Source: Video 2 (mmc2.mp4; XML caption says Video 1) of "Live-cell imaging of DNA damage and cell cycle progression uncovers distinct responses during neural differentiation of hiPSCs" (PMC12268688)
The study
The authors put a three-part reporter, Focicle, into hiPSCs, differentiate them into neural progenitors and neurons, and compare DNA damage responses and cell cycle state.

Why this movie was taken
It is an example of the laser experiment. Green is YPet fused to the foci-forming region of 53BP1, a protein that binds at DNA double-strand breaks; it also outlines nuclei. The reporter also carries mRuby3-hCdt1 (red, G1) and mTagBFP2-hGmnn (blue, S/G2/M). Coloured boxes labelled S1:3 to S1:10 are regions of interest for the 405 nm laser (stated as 1 × 10 µm), used without sensitizer. Single-panel confocal view, 60× objective. The methods give a 10 s wait after the laser scan, then one image per minute for 10 min; no clock is printed. Scale bar 5 µm.

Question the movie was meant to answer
Does the 53BP1 reporter signal in the nuclei change after laser microirradiation, and if so where and how fast?

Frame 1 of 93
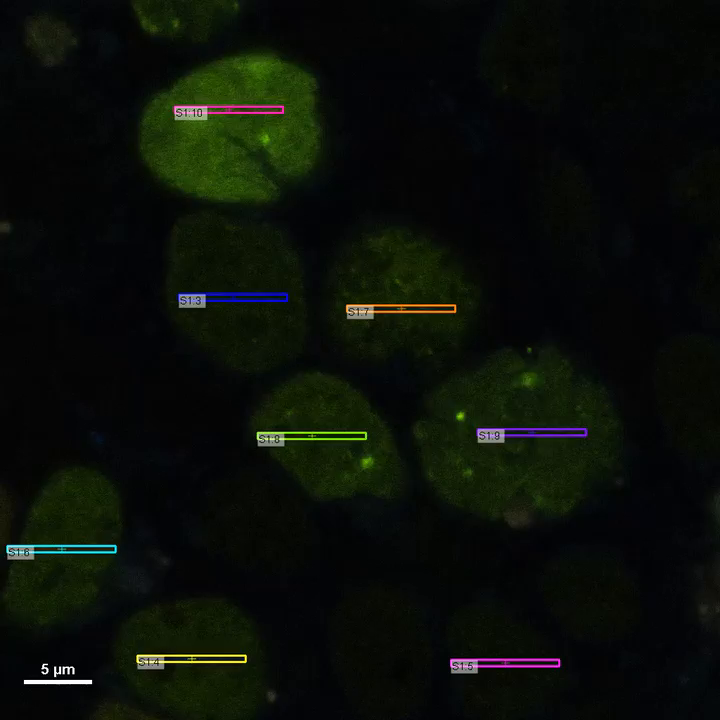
The nuclei hold a mobile reserve of the YPet-53BP1 fragment, which can gather wherever DNA breaks mark the surrounding chromatin. From other work, ATM signalling through γH2AX and MDC1 recruits RNF8 and RNF168, and 53BP1 then docks on nucleosomes carrying both H2A ubiquitylated at lysine 15 and H4K20 methylation. Because this fragment reads those marks rather than the broken ends, its accumulation reports a chromatin response that normally takes minutes to build. The 405 nm laser is meant to place damage in a narrow strip across each targeted nucleus, so recruitment should appear as a line there.

For now the reporter is mostly spread through the nucleoplasm, and no nucleus shows a stripe along its target, so this is either before irradiation or before detectable recruitment. Cells differ widely in reporter level: the S1:10 nucleus is rich in it, while S1:3 and S1:5 hold little, so a response may be harder to see in those two. The nuclei at S1:8, S1:9 and S1:10 already carry a few compact foci away from their targets, probably spontaneous damage such as replication-stress lesions. The dark cleft in S1:10 is probably a nuclear-envelope fold. hCdt1 and hGmnn signals are too weak here to assign cell-cycle phase.

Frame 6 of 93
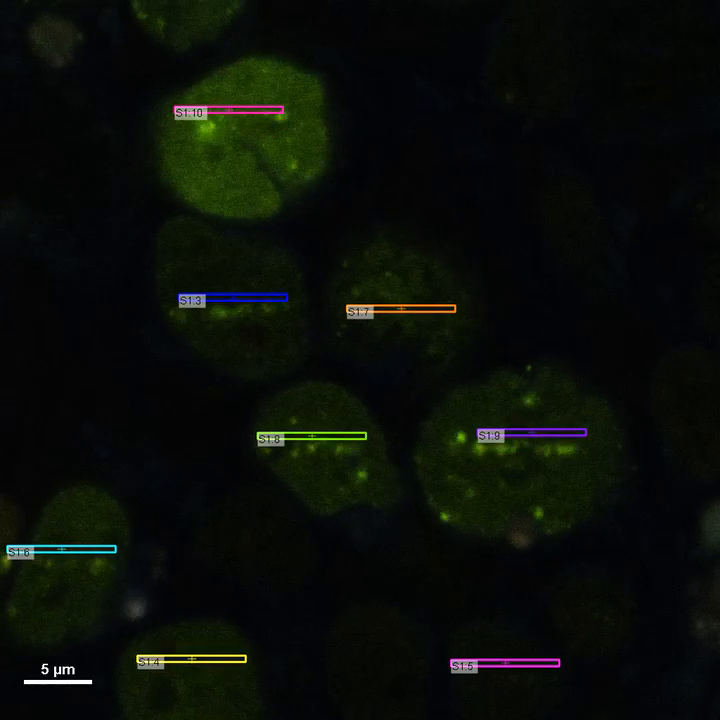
The irradiated nuclei are now gathering the 53BP1 reporter on damaged chromatin. The diffuse reporter first drops by roughly a tenth or more in the targeted nuclei, while the untargeted nucleus beside S1:10 hardly changes, so the laser probably fired between the first two images and bleached some YPet. The second image still shows no line, but in the third, rows of foci cross S1:3, S1:8 and S1:9, with a partial row in S1:6. Each row runs parallel to its target, about 1 µm to the same side. The nuclei shift 0.7–0.9 µm that way between these two images, so the damaged chromatin was probably carried off the fixed boxes. The restriction to the targets points to laser damage rather than spontaneous breaks.

The rows are beaded, probably because 53BP1 spreads over separate modified chromatin domains, with gaps at nucleoli or chromatin-poor regions. S1:10 has foci near both ends of its target, but its other foci come and go, probably with focal plane, so its response is uncertain. S1:4, S1:5 and S1:7 show no clear line. S1:3 responds visibly despite little reporter. No clock fixes the interval, but a lag before foci form is expected: 77–160 s after ion irradiation in HeLa cells (PMC3408406).

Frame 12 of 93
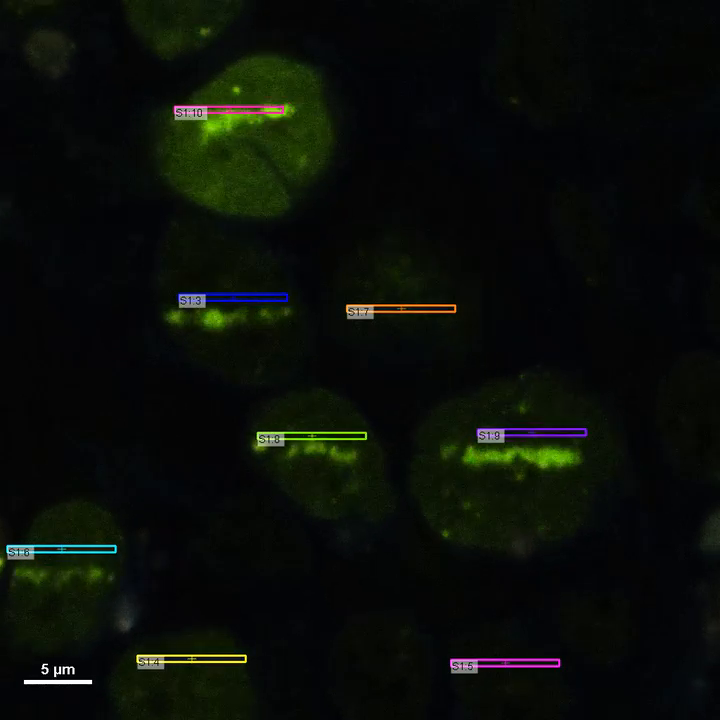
The damaged chromatin is binding much more 53BP1 reporter, so the recruitment seen earlier is still building. In S1:9, the beads fuse into a nearly continuous, thicker band, S1:6 completes its row, and S1:3 and S1:8 strengthen theirs. Gaps fill mostly within the same strips, probably as RNF168 extends H2A ubiquitylation along damaged chromatin and creates more docking sites. S1:10 now has a clear, slightly tilted line, so its doubtful response was real.

The nuclei keep drifting, and the lines in S1:6 and S1:9 move with them, now almost 2 µm off target. This supports a reporter bound to chromatin that moves with the nucleus.

Off-target foci and nucleoplasm dim in S1:8 and S1:9 as the lines brighten. Laser-damaged chromatin may be drawing down a limited reporter pool, but focal drift or bleaching could contribute. S1:7 also fades, probably by leaving focus, so its lack of a line is inconclusive. S1:4 and S1:5 still show none.

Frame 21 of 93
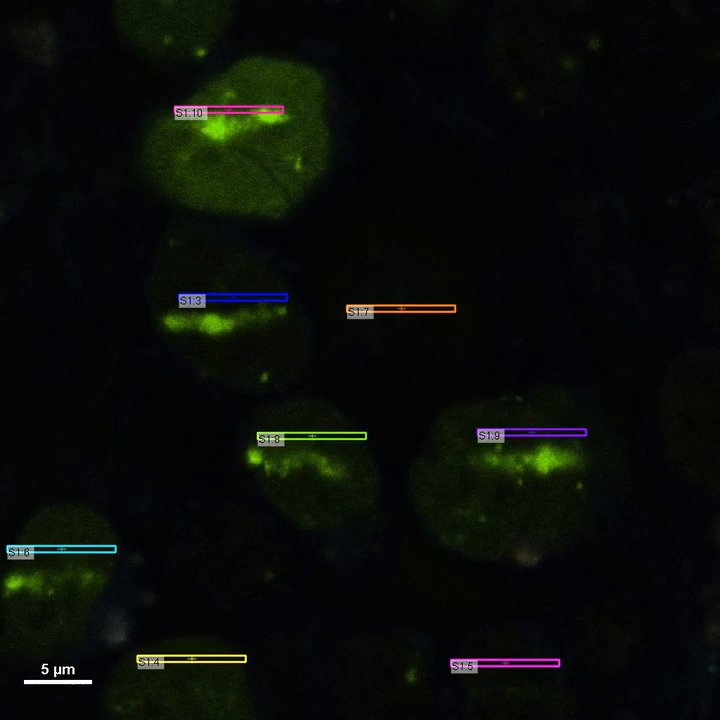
The damaged chromatin is still gaining 53BP1 reporter in most responding nuclei, and the added signal gathers unevenly. S1:3, S1:6, S1:8 and S1:10 all brighten, S1:8 and S1:10 the most. S1:10 concentrates its line into two swellings, S1:3 merges beads into a thick segment, and S1:8 builds up a strong focus near its nuclear edge while the rest of its line bends. Neighbouring 53BP1 domains may be coalescing, as repair foci do in other cells, or nearby docking sites may simply be filling until they blur together; one optical plane cannot separate these.

S1:9 is the exception, losing signal progressively from one end of its band and leaving one dominant cluster. Its outline on that side fades too, so a focal shift is more likely than completed repair. S1:3 also shows an off-target focus alongside its strong line, though focus could have revealed it.

S1:5 now shows a faint beaded row parallel to its target and about 2 µm away, on the same side as the other displaced lines, so even this reporter-poor nucleus is probably responding. The untargeted nucleus beside it gains a few bright foci but no line; these could be new damage or foci entering the plane. S1:4 has only scattered specks, and S1:7 is essentially out of view.

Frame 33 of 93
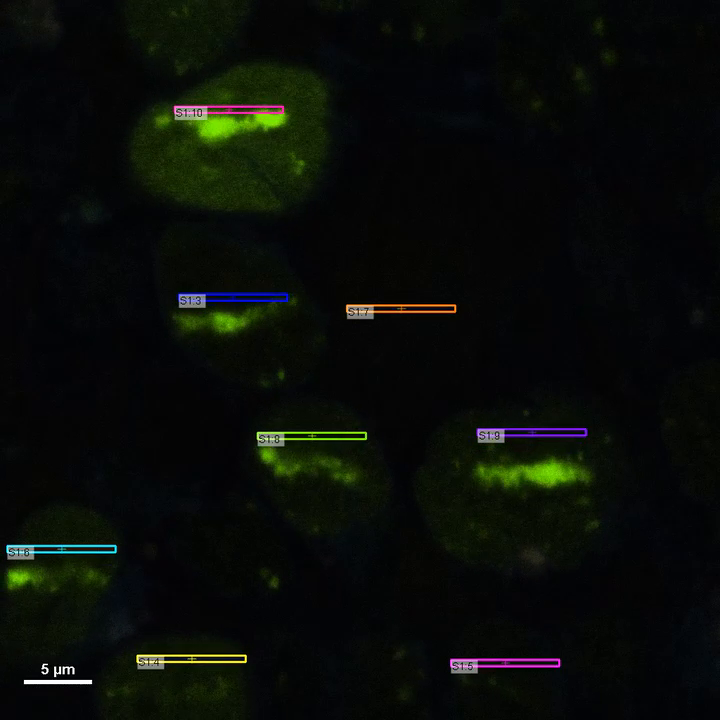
The damaged chromatin in S1:9 and S1:10 now holds more 53BP1 reporter, so the response has not started to resolve in these cells. S1:9 regains its band step by step along roughly the full target length, which supports my reading that its earlier loss was focal rather than repair. The band now lies about 3 µm from the fixed target, after moving with its nucleus.

In S1:10, the bridge between the two swellings fills while the swellings barely move closer. That favours new docking in the gap over domains coalescing. Its nucleoplasm dims as the line brightens, but the untargeted nucleus next to it dims at least as much, so bleaching explains this without a limited reporter pool.

S1:6 also gains signal, S1:8 fades and returns, probably with focus, and S1:3 weakens modestly, so the nuclei are not reaching their maxima together. S1:4 now gathers its specks into a ragged row below its target, and S1:5 sharpens its line. Both build visibly later than S1:3, S1:8 and S1:9, either because recruitment is slower there or because the tracks are only now in the plane. The S1:5 line has tilted away from its target, suggesting that the nucleus has turned or deformed. Foci also multiply in an untargeted nucleus far from any box, without forming a line. S1:7 remains out of view.

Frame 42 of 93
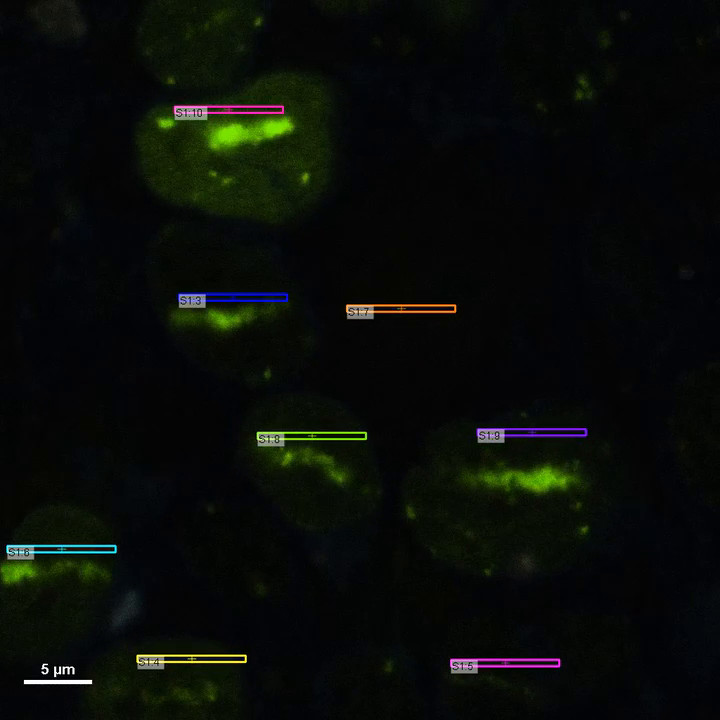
The damaged chromatin is mostly keeping its bound 53BP1 reporter rather than adding more, so the response looks near a plateau here in the strong responders. S1:10 gains a little more at the start of the interval and then holds its filled line, while S1:6 and S1:9 retain theirs. S1:3 and S1:8 weaken. S1:8 loses its strong focus near the nuclear edge as the rest of its line tilts, which could be nuclear rotation or a focal change as easily as reporter release.

The weaker responders are still sharpening. S1:4 strengthens its ragged row, about 2.5 µm from its target and on the same side as the displaced lines. S1:5 carries a thin, continuous line that slants away from its target, dim in absolute terms but well above its own faint nucleoplasm. Low reporter content therefore limits how bright a track looks more than whether it forms.

The lines in S1:10 and S1:3 move in opposite lateral directions with their nuclei, so stage drift alone cannot explain the displacement; the cells are moving or deforming too. Off-target foci in S1:10 and S1:9 sharpen, probably from focus rather than new breaks.

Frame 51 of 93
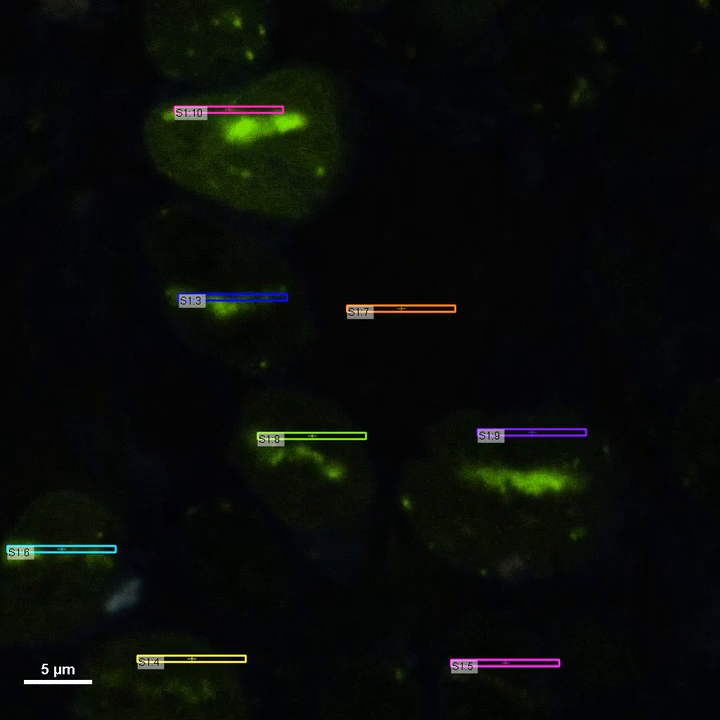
The damaged chromatin still holds its 53BP1 reporter with no sign of general release, consistent with the plateau I suggested. S1:9 keeps its dense band and S1:8 its bent, clustered line. In S1:10, the bridge between the swellings narrows only late in the interval, after staying filled; that could be a small local loss or rearrangement, but a focal shift would do the same.

The nuclei move by different amounts. S1:3 and S1:6 carry their lines roughly 1 µm back toward their targets, while the S1:9 band stays about 3.5 µm off, which strengthens the case for independent cell movement. Their lines are now partly hidden under the box overlays, so the apparent weakening of S1:3 and S1:6 is not evidence of repair.

S1:4 keeps its row with about the same contrast, slightly more diffuse, and S1:5 keeps its slanting line, so both weaker responders also retain reporter. The untargeted nucleus beside S1:10 shows sharper scattered foci but no line, probably spontaneous damage coming into focus. S1:7 remains out of view.

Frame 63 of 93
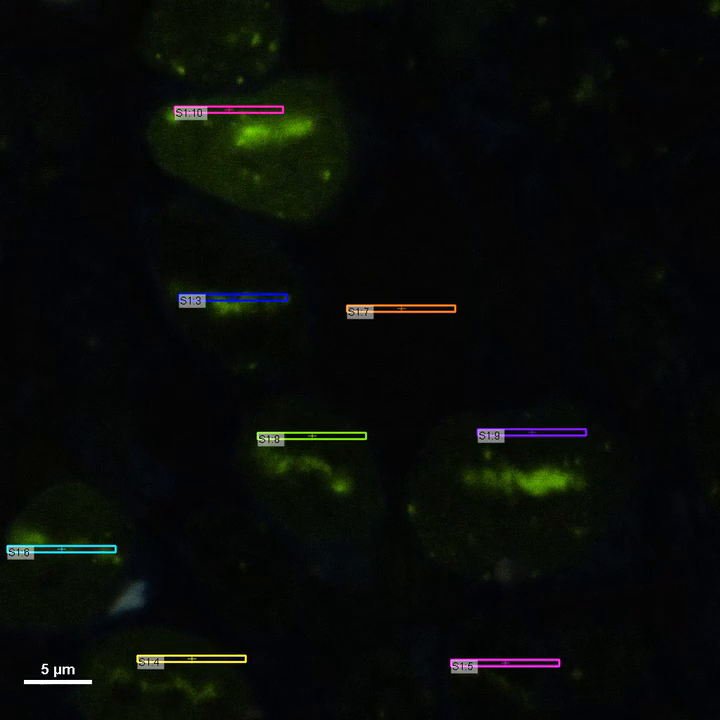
Most targeted nuclei keep the 53BP1 reporter on their damaged chromatin, and the losses seen here do not yet amount to repair. S1:9 loses one half of its band midway, then shows it again along nearly the full length. Such a quick return fits chromatin tilting or moving through the optical plane better than release and rebinding. S1:10 holds a strong line until late, when both swellings dim and thin while its nucleoplasm stays visible. Some 53BP1 could be leaving, but the abrupt drop makes a focal change more likely; in other cells, 53BP1 usually persists on laser damage well beyond minutes.

S1:4 now shows a sharper, winding row about the length of its target, so its late, weak start has become a clear response. S1:5 holds its slanting line. S1:6 carries the brighter end of its line across the target while the other end stays close to it, suggesting that the nucleus is rotating or deforming as well as moving. S1:8 keeps its curved line, S1:3 fades slightly, partly behind its box, and S1:7 remains out of view.

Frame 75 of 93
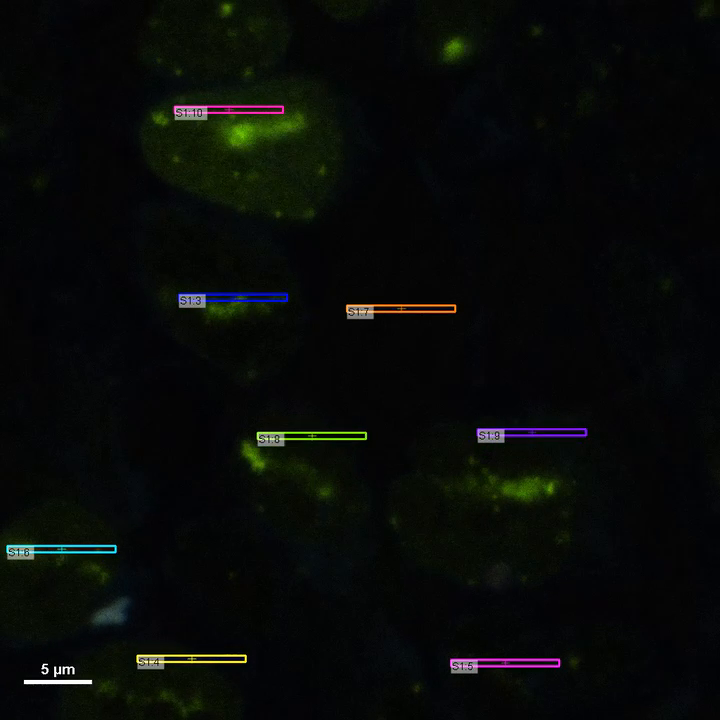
The damaged chromatin in S1:10 keeps its 53BP1 reporter, and its apparent loss now looks optical. The line fades to two diffuse patches while the nucleoplasm stays visible and the cleft reappears, then returns in the same place and orientation along with sharper off-target foci. Release and rebinding would be unlikely to restore the same pattern so abruptly, so this supports the focal explanation for its earlier dimming.

Several nuclei change together at that last step: S1:3 regains its row, S1:8 shows a strong focus at its nuclear edge as the middle of its line weakens, and S1:9 loses much of one half of its band. The shared timing suggests a common shift in focus that sampled each damage track at a different depth. S1:6 blurs and dims at the bright end of its line, which is now partly hidden by its label, leaving a small cluster clear at the other end; repair cannot be inferred there.

A large focus also sharpens in an untargeted cell, probably spontaneous damage or a 53BP1 nuclear body entering the plane. S1:4 keeps its row and S1:5 a fainter slanting line; S1:7 remains out of view.

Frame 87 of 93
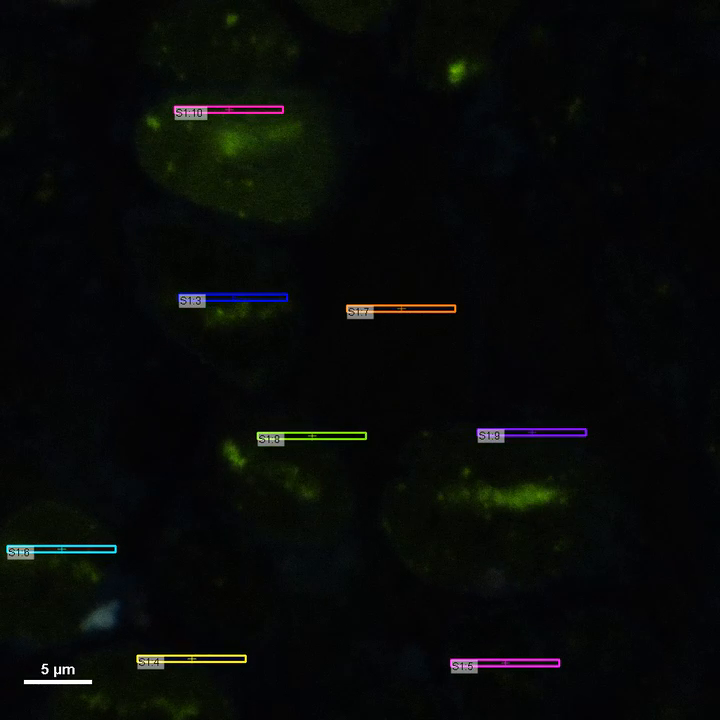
The damaged chromatin is still holding its 53BP1 reporter, with no coordinated release across the targeted nuclei. S1:10 keeps a strong line for most of the interval, then blurs and dims abruptly at the end as the small foci along its lower edge also disappear and the nucleoplasm stays visible. S1:9 partly regains its missing half at about that step, as a faint, beaded extension of the brighter half. Opposite changes in the two nuclei argue against bleaching or general repair, and fit tracks tilting or moving through the optical plane.

S1:9 now carries its band about 4.5 µm from the target, while S1:8 moves sideways by roughly 1.5 µm with its edge focus and the rest of its line, as expected for chromatin-bound reporter. S1:3 looks more beaded, and S1:4 keeps its row. S1:6 shows a small cluster at one end and a blurred glow at the other, now at the edge of the field and partly under its label. S1:5 no longer shows a clear line; it fades from view just after the common shift, so focus is likelier than release.

The large focus in the untargeted cell persists as it moves about 1.6 µm, so it is a lasting structure, though its origin remains unclear. S1:7 remains out of view.

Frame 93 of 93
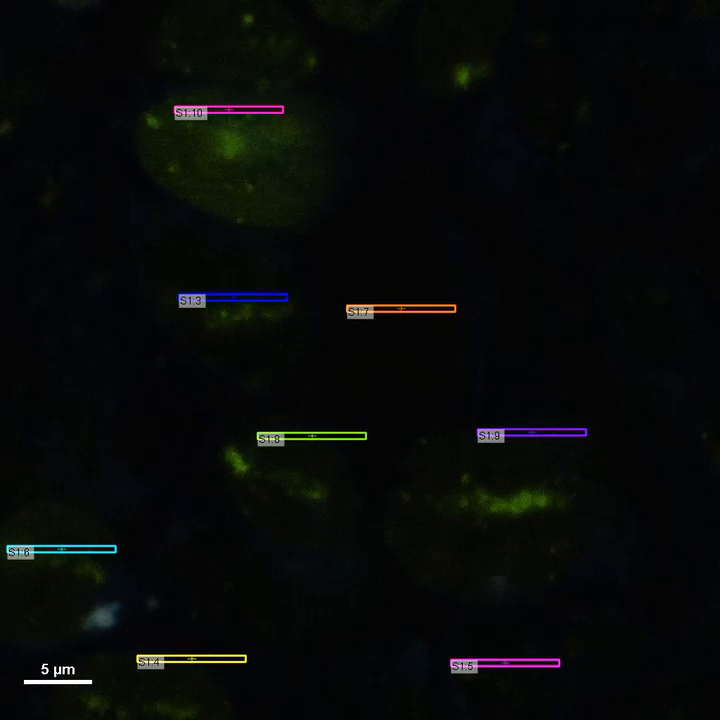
The damaged chromatin still carries its 53BP1 reporter as the movie ends, so recruitment has outlasted the recording in most responding nuclei. S1:9 keeps most of its band, noticeably dimmer and now about 5 µm from its target. S1:8 retains its edge focus and sloping line, and S1:3 its beads. S1:4 keeps a fainter row and S1:6 a small cluster.

S1:10 is the exception among the strong responders: one half of its line fades to haze over several frames, leaving a single diffuse patch. Its nucleoplasm and several off-target foci stay visible, so this is not loss of the whole nucleus from view. The track probably lies at another depth, as when it returned earlier, but local release cannot be excluded because no return is seen. The same holds for S1:5, whose faint line has not come back.

Overall, 53BP1 gathered along laser tracks in seven of eight targeted nuclei, all but S1:7, probably through spreading chromatin ubiquitylation, then largely plateaued; S1:4 and S1:5 showed their lines later than the rest. Untargeted nuclei dimmed about as much as targeted ones after the early images, so much of the late fading is bleaching. Repair completion is not shown, exact rates remain unknown, and S1:7 left the focal plane too early to judge.

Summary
The 53BP1 reporter circulates in the nucleoplasm until chromatin around DNA breaks gains the histone marks it binds. From other work, ATM signalling leads RNF8 and RNF168 to ubiquitylate H2A, and 53BP1 docks where H4K20 methylation is also present. At frame 1 the targeted nuclei show diffuse reporter and scattered foci, but no lines. By frame 6, S1:3, S1:8 and S1:9 carry beaded rows and S1:6 a partial one; by frame 12 these have strengthened and S1:10 has joined. S1:5, poor in reporter, shows a faint row by frame 21, and S1:4 a ragged one by frame 33. Most strong responders gain signal through frame 21, and S1:10 until about frame 36, before recruitment largely plateaus. Later losses in S1:9 and S1:10 often reverse, so focus explains them better than repair. At frame 93, most responders retain reporter, although S1:10 is reduced to a hazy patch and the S1:5 line has left view. Bound tracks travel with their nuclei. The images cannot tell hiPSC from hNPC; the separate file supplied as Video 1 makes hNPC more likely.

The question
Whether and where are clear: reporter gathers in lines matching the laser targets in seven of eight nuclei, displaced as cells move (compare frames 1, 21 and 42). S1:7 left focus, so it does not count as a non-responder. Untargeted nuclei form no lines, though two dim ones gain scattered foci during the recording; focus, spontaneous damage and imaging light cannot be separated.

How fast is only approximate. The 93 frames hold 32 distinct images, each shown about three times. Targeted nuclei dim between the first and second image, so the laser probably fired there; lines are absent in the second image and present in the third. At the stated one image per minute, that puts first lines about a minute after the laser and the S1:10 plateau at roughly 11 min, with the movie lasting about 31 min rather than the stated 10. Squeezed into 10 min, images would be about 19 s apart and lines would appear within about half a minute. Published lags of 77–160 s after ion irradiation (PMC3408406) and an inflection at 2–4 min after a multiphoton laser (PMC3509127) fit the one-minute spacing better, but no clock settles it. The other movie of the paper behaves alike: lines appear in its third image, only in its two targeted nuclei. Focal drift and bleaching prevent measuring release or repair.

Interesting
1. Bright preexisting foci in S1:8 and S1:9 disappear as their lines grow, and their nucleoplasm falls faster up to frame 18 than that of an untargeted nucleus. Laser damage may draw reporter or RNF168 from older sites. Confidence is low because laser bleaching and focus compete, and after frame 18 the untargeted nucleus dims just as much. Z-stacks, unirradiated controls and RNF168 overexpression could test this.

2. The S1:9 band thickens from about 0.6 µm at frame 6 to about 1.2 µm by frame 21, with parts reaching 1.6 µm, wider than the roughly 0.5 µm drawn target. Histone marks may spread into neighbouring chromatin. The thickening is measured, but spreading is uncertain because blur, movement and brighter signal also widen bands. Compare with γH2AX and an end-binding protein such as Ku, with and without RNF168 depletion.

3. S1:9 carries its band about 5 µm from target, while other nuclei move less or reverse, and the S1:5 line tilts away from its target. Independent cell movement is likely, with rotation or deformation possible. I am fairly confident of the movement, not that damage causes it. Track unirradiated nuclei in 3D, with and without actomyosin inhibition.

